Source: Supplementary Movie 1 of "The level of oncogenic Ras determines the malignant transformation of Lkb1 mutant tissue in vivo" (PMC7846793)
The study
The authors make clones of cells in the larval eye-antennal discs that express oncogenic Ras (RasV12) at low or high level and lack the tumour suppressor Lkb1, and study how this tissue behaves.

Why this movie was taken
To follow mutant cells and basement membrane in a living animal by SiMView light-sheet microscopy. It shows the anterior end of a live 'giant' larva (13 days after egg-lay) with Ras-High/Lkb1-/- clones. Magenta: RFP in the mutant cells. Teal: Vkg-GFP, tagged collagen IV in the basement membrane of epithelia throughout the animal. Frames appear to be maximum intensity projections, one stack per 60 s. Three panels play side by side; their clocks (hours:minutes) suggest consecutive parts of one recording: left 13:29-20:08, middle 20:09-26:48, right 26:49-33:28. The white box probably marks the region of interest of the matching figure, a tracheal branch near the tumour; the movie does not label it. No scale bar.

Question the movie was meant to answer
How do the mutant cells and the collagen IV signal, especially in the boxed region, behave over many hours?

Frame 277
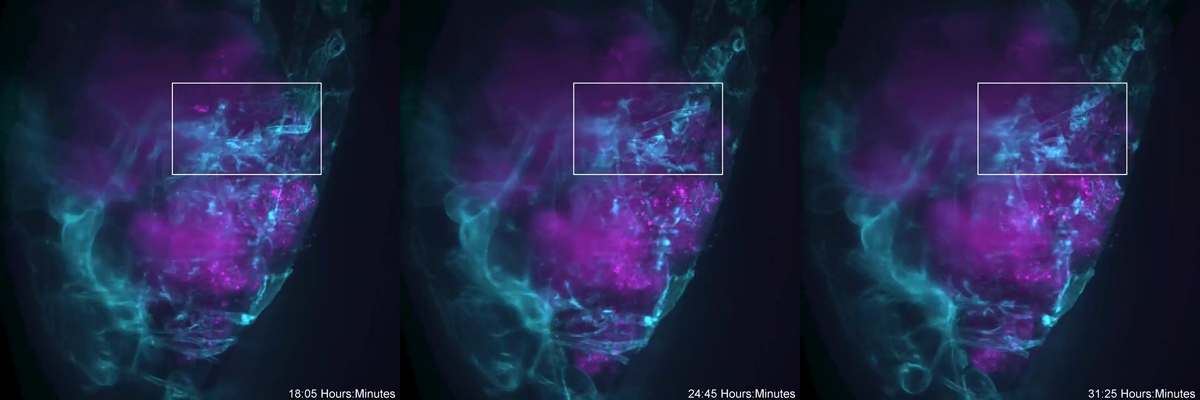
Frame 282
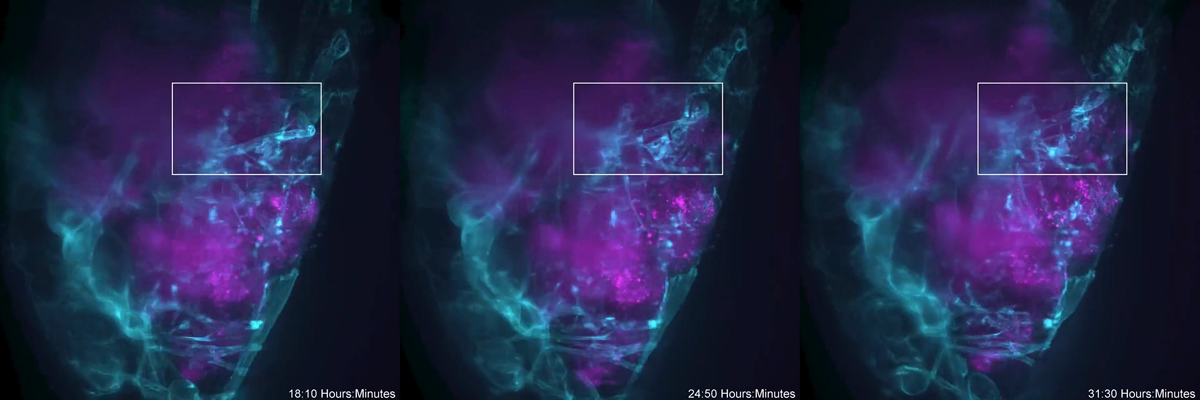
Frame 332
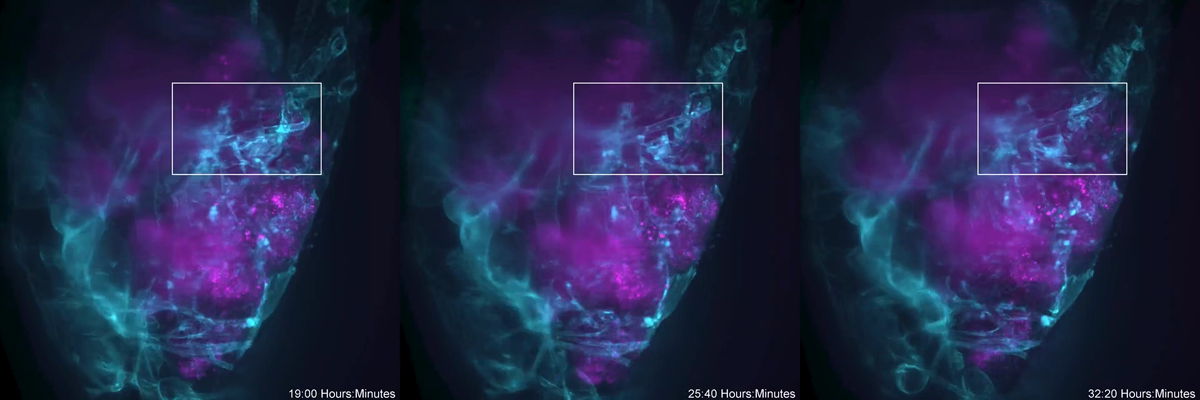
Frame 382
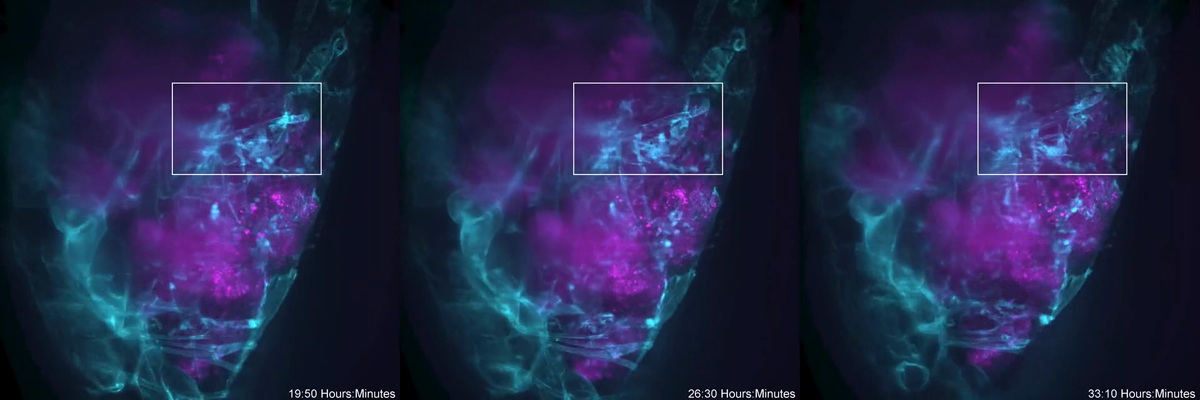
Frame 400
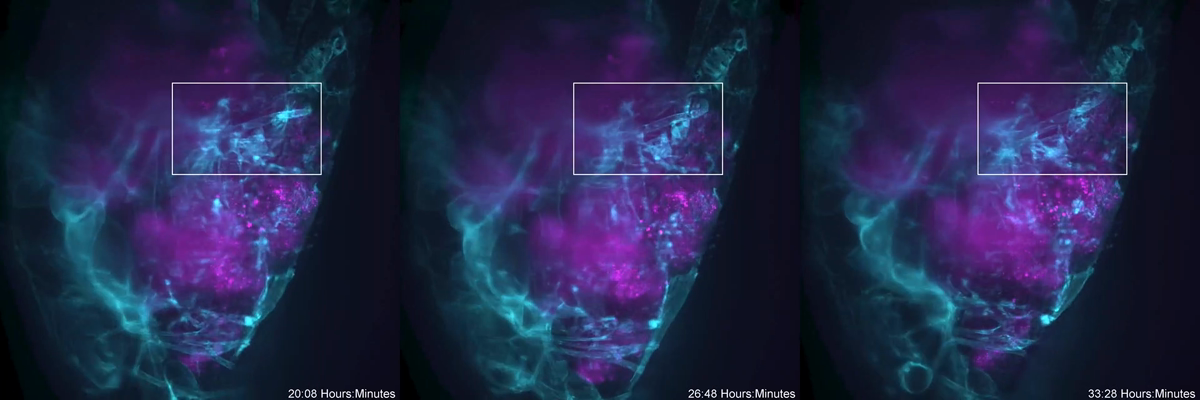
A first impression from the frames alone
The sheath seems to slide off the tube like a sleeve and gather into a clump. Seen: after the break, fine Vkg-GFP fibres fan out from a bright stub. From about 24:10 they gather into a clump beside the tube, and by the third panel the clump is dense and the straight tube dim. The summary reports Vkg-GFP in the outer half of the box falling by about a fifth while the wall on the other side does not dim. Inference: pre-tensioned collagen may recoil, leaving a tube with little collagen coat. Slow condensation over hours could then reflect elastic recoil, contraction by attached cells or hemocytes, or partial breakdown. Displacement and degradation have different meanings for invasion, and total signal could separate them.

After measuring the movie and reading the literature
Collagen tears from a tube, then partly rebunches
In one tumour-bearing fly larva, a bright collagen meshwork and a tube separated within one minute during a jolt of the whole body, and hours later some collagen left on the tube shifted into a clump beside it, so part of the local dimming in this film is rearrangement, not destruction.

What cannot be tested comes first. This is one event on one tube in one larva, seen in maximum projection, with no tube marker, no 3D signal and no tumour-free animal. Cause and mechanism are inference.

The boxed region holds a tube, probably the tracheal branch of Fig. 4, bright along its outer shaft and covered further in by a bright collagen IV meshwork. At 18:20 they look like one structure; at 18:21 they are apart. In that minute the whole animal jolts: box, body wall, tumour and head end all show about their largest change of the movie. The wall then regains its old posture, similarity 0.94-0.95. The outer box does not, falling from 0.93 to 0.58. The lower meshwork returns within a pixel of its place while the tube rests on a new line. This looks like a tear in tissue under tension.

The first reader saw a sleeve sliding off slowly as the tube dimmed. The order is different. The inner tube is dim within an hour of the break (ridge 74, against 166 when the network covered it), stays at 66-67 until 26.6 h and ends at 56. Its dimness comes from the separation. The slow event concerns the middle of the tube: between about 24:00 and 24:54 a looped clump appears as a bright knot fades. Knot falls 74.8 to 47.8, clump rises 42.0 to 61.6, and the enclosing region barely changes, 41.4 to 39.5. The pattern survives 49 of 49 ROI placements, yet it is not one-way: after 32 h the balance has largely swung back. So material moves beside and against the tube; it does not simply slide off.

Loss is not excluded. The outer shaft dims from 177 to 99, and the enclosing region loses about 28% from just after the break to the end, far more than the left wall.

The larvae were glued with mouthparts held extended, so a mounting tear is the leading trigger. Tumour proteases, high in these discs, may have weakened the tissue; that is untested.

The paper calls the dimming degradation and plots a fall over 0-14 h from 2D projections. It describes neither break nor clump. If the clocks agree, its plot ends before this break, so the finding does not undo it; it bears at most on the 48 h picture. The nearest work opened is fibroblasts stretching basement membrane without proteases (PMC5640679). What remains new is this single event.

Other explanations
1. Collagen IV degradation by tumour proteases (the paper's reading). For: shaft ridge 177 to 99 and thinning fan, high MMP in mutant discs. Against: the inner dimming takes one frame; knot loss at 23-27 h is matched by clump gain. About 50% as a contributor, 15% as sole cause.
2. Mounting or handling artefact: a glued, stretched, struggling larva tears attachments. For: Methods; whole-body jolt in the break frame. Against: nothing decisive. About 60% as main trigger; it is the trigger favoured above.
3. Projection effect: structures at different depths shifted past one another and were never attached. For: single view, maximum projection; knot and clump later partly re-merge. Against: the outer box never regains its old appearance in matched postures over the next 1.6 h. About 25%.
4. Contraction by cells, or hemocytes gathering collagen. For: the clump rounds up within about an hour. Against: no marker; red rises diffusely in every ROI, not specifically in the clump; no overall compaction. About 20%.
5. Bleaching or display scaling. Against: upper background flat, wall and tumour green fall only 4-8%; no step at the break in file format. Under 5%.
The rivals overlap, so the figures do not sum to 100%.

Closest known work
NEAREST: PMC5640679 (opened): cancer-associated fibroblasts pull, stretch and soften basement membrane and widen laser holes without metalloproteases. Same: basement membrane can fail mechanically near tumour cells. Differs: mouse mesentery ex vivo, fibroblast-driven. What is left as new is only this one event: a collagen meshwork and a larval tube separating in a frame, with later local rebunching.
PMC7846793 (opened; source): same recording and the dimming, read as degradation; no break or displacement described.
PMC8396170 (opened): review of RasV12; scrib-/- tumours, MMP1-dependent basement membrane degradation, tumour cells on trachea; no collagen displacement in the passages returned.
PMC10335704 (opened): basement membrane constriction in egg chambers; laser cuts test tension of enclosed cells; no sheath collapse in the passages returned.
PMC9498339 (search result only): basement membrane perforations that grow around spheroids.
Ten title-and-abstract searches found no matching report; weak evidence of absence.

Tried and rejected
Phase-correlation registration failed, replaced by correlation matching on the lower network; panel 3 needed up to 5 px. Left-wall posture matching by shift search was unreliable, often hitting the limit, so replaced by best-match similarity. Tested and rejected: inner tube dims with clump growth; overall compaction; red enrichment in the clump; a one-way transfer from knot to clump (largely reversed at the end); a break confined to the box (the whole body jolts). Knot-clump correlation is -0.76 with touching ROIs over 40 windows and -0.66 with a gap; tube motion may contribute, so it is not used as proof.

